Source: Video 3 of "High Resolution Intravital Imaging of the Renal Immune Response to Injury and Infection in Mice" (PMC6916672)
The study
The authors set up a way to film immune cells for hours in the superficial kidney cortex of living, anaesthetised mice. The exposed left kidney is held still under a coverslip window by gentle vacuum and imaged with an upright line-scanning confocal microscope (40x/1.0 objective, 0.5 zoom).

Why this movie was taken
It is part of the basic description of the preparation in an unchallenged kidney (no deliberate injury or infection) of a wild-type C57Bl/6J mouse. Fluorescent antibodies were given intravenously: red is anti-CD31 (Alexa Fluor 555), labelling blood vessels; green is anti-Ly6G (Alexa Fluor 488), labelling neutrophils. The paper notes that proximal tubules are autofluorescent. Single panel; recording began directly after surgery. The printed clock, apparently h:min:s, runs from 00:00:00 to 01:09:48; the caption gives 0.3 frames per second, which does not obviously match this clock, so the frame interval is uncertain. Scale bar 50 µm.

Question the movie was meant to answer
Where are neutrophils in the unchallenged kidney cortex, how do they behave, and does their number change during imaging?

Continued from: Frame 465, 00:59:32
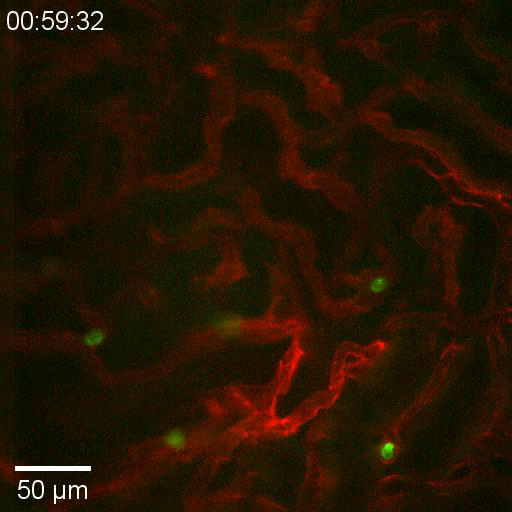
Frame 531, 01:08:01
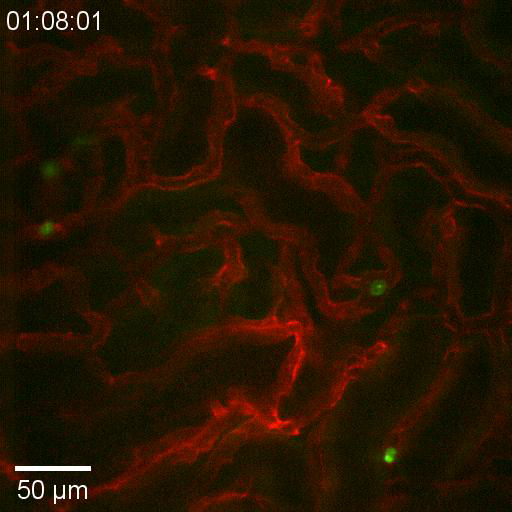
The kidney closes out the hour still exchanging neutrophils between its capillaries rather than accumulating them. The cell on the central vessel sharpens, moves about 9 µm along it in half a minute, and is gone by 01:00:11. The lower-left neutrophil stretches and advances about 12 µm, near 8 µm/min and consistent with crawling, then disappears by 01:02:22. The cell at the fork holds for about six minutes, flattens along its CD31-lined branch, then accelerates through about 15 µm in half a minute and is gone by 01:05:42. That speeding up before loss fits release into flow.

Meanwhile, a neutrophil emerging at the upper left by 01:02:22 moves one way for about 15 µm at 2–3 µm/min, fitting slow crawling, along the route the earlier queue used. Two blurrier profiles lie behind it by the end, but capillary walls there also sharpen at 01:08:01, so depth may reveal some.

The loop neutrophil stays arrested. The long-held cell dims several times for a frame or two and returns two-lobed at nearly the same place, so it is probably leaving focus. About five cells remain, with no clear exit into the tissue, so recruitment is still unsupported.

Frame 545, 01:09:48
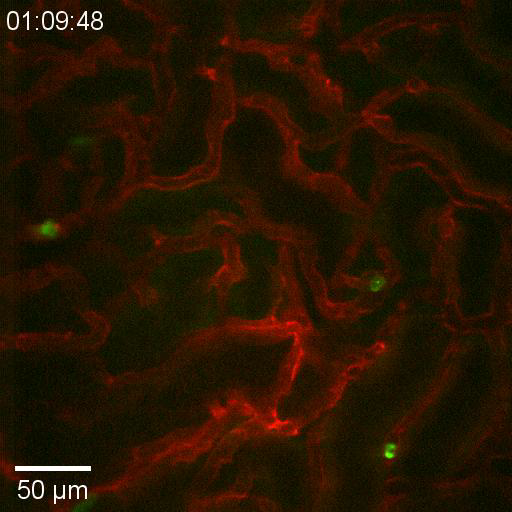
Neutrophils still move and stop inside the capillary network as recording ends. At the upper left, the higher of two Ly6G-positive cells travels about 40 µm to meet the slow crawler in 1.5 min. It covers nearly half of that in the first 15 s, then slows and pauses before the two signals merge by 01:09:33. The early burst is too fast for ordinary crawling, so flow probably carried it before it re-engaged the endothelium or met the cell ahead. The merged profile is brighter, fitting two adjacent or overlapping cells.

The loop neutrophil and long-held cell move only about 3 µm. The latter's two bright patches together span about 9 µm, one cell's width, so Ly6G gathered at two sides explains them at least as well as the deformation I proposed. A dim neutrophil appears in the wide lower-left vessel at the edge.

About five or six cells remain. In this single plane, neutrophils appear intravascular, with local turnover and no sustained recruitment over the hour.

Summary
Peritubular capillaries wind between the proximal tubules of the resting cortex and carry neutrophils, some briefly held and some crawling. At first only tubular autofluorescence is readable. From 00:00:53, anti-CD31 reaches the endothelium, and by 00:01:40 the capillaries stand out; Ly6G-positive neutrophils become visible alongside, probably because label has arrived.

Many neutrophils appear in a single frame, as expected for cells carried by blood. Others lodge: an elongated cell stays about 3.5 min, then is probably swept off at 00:05:31. An oval cell holds about 16 min, draws itself into a wider vessel and is gone at 00:19:07. A round cell seen from 00:01:24 shifts back and forth by several µm but is still at nearly the same site at 01:09:48, lost from focus only for a frame or two at a time. From 00:21:56 to 00:29:15 one cell advances about 25 µm inside a capillary, fitting crawling, then leaps about 40 µm in one frame at 00:31:42. Others follow one another along the wide lower-left vessel at about 4–11 µm/min (00:34:46–01:02). At the left, a queue of four or five clears within half a minute at 00:58. A loop neutrophil holds from 00:53:46, and two signals merge by 01:09:33.

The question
The movie answers partly. Neutrophils appear to lie inside capillaries, most clearly at 00:03:58, 00:17:50–00:18:59, 00:21:56–00:31:42 and 00:53:46 onward. Their behaviour is the clearest result: they pass, lodge, crawl and leave. In resting glomeruli too, neutrophils are retained and some migrate, with dwell times near 3.5 min [PMC10909409]; here several stays are longer. Visible numbers rise from none to four or five within the first ten minutes, as label accumulates, then fluctuate, reaching about eight while the queue lasts and falling back to five or six. I see no sustained recruitment or clear exit into tissue. However, one drifting plane shows few cells, and intravenous antibody could miss neutrophils already outside vessels. There is also no unoperated comparison, so an effect of surgery cannot be excluded.

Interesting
1. The long-held neutrophil changes from an even Ly6G rim (00:02:34) to a bright patch on one side (by 00:07:34), which shifts around the cell, and later to a two-lobed form (from about 00:46). Antibody-driven clustering, polarisation, squeezing or an overlapping second cell could explain this. The change is clear, its cause uncertain. Labelled Fab fragments or a genetic neutrophil reporter, with z-stacks, would separate these.

2. Neutrophils repeatedly crawl one way along the same capillaries, and when they suddenly speed up they go in the direction they were crawling (00:31:42, 00:46:04, 01:05:34). Crawling may therefore run with blood flow here, or flow may push weakly attached cells. I am confident of the shared direction, less of its cause. Imaging a plasma or red-cell flow tracer in the same vessels, plus blocking Mac-1 or LFA-1, would test it.

3. The queue at the left (00:46–00:58) builds over minutes and then empties almost at once. The front neutrophils could have slowed local flow until one let go, or a pressure change could have flushed them all. The clearance is clear in this plane; the plugging is a guess. Measuring red-cell speed before and after such a release would tell.

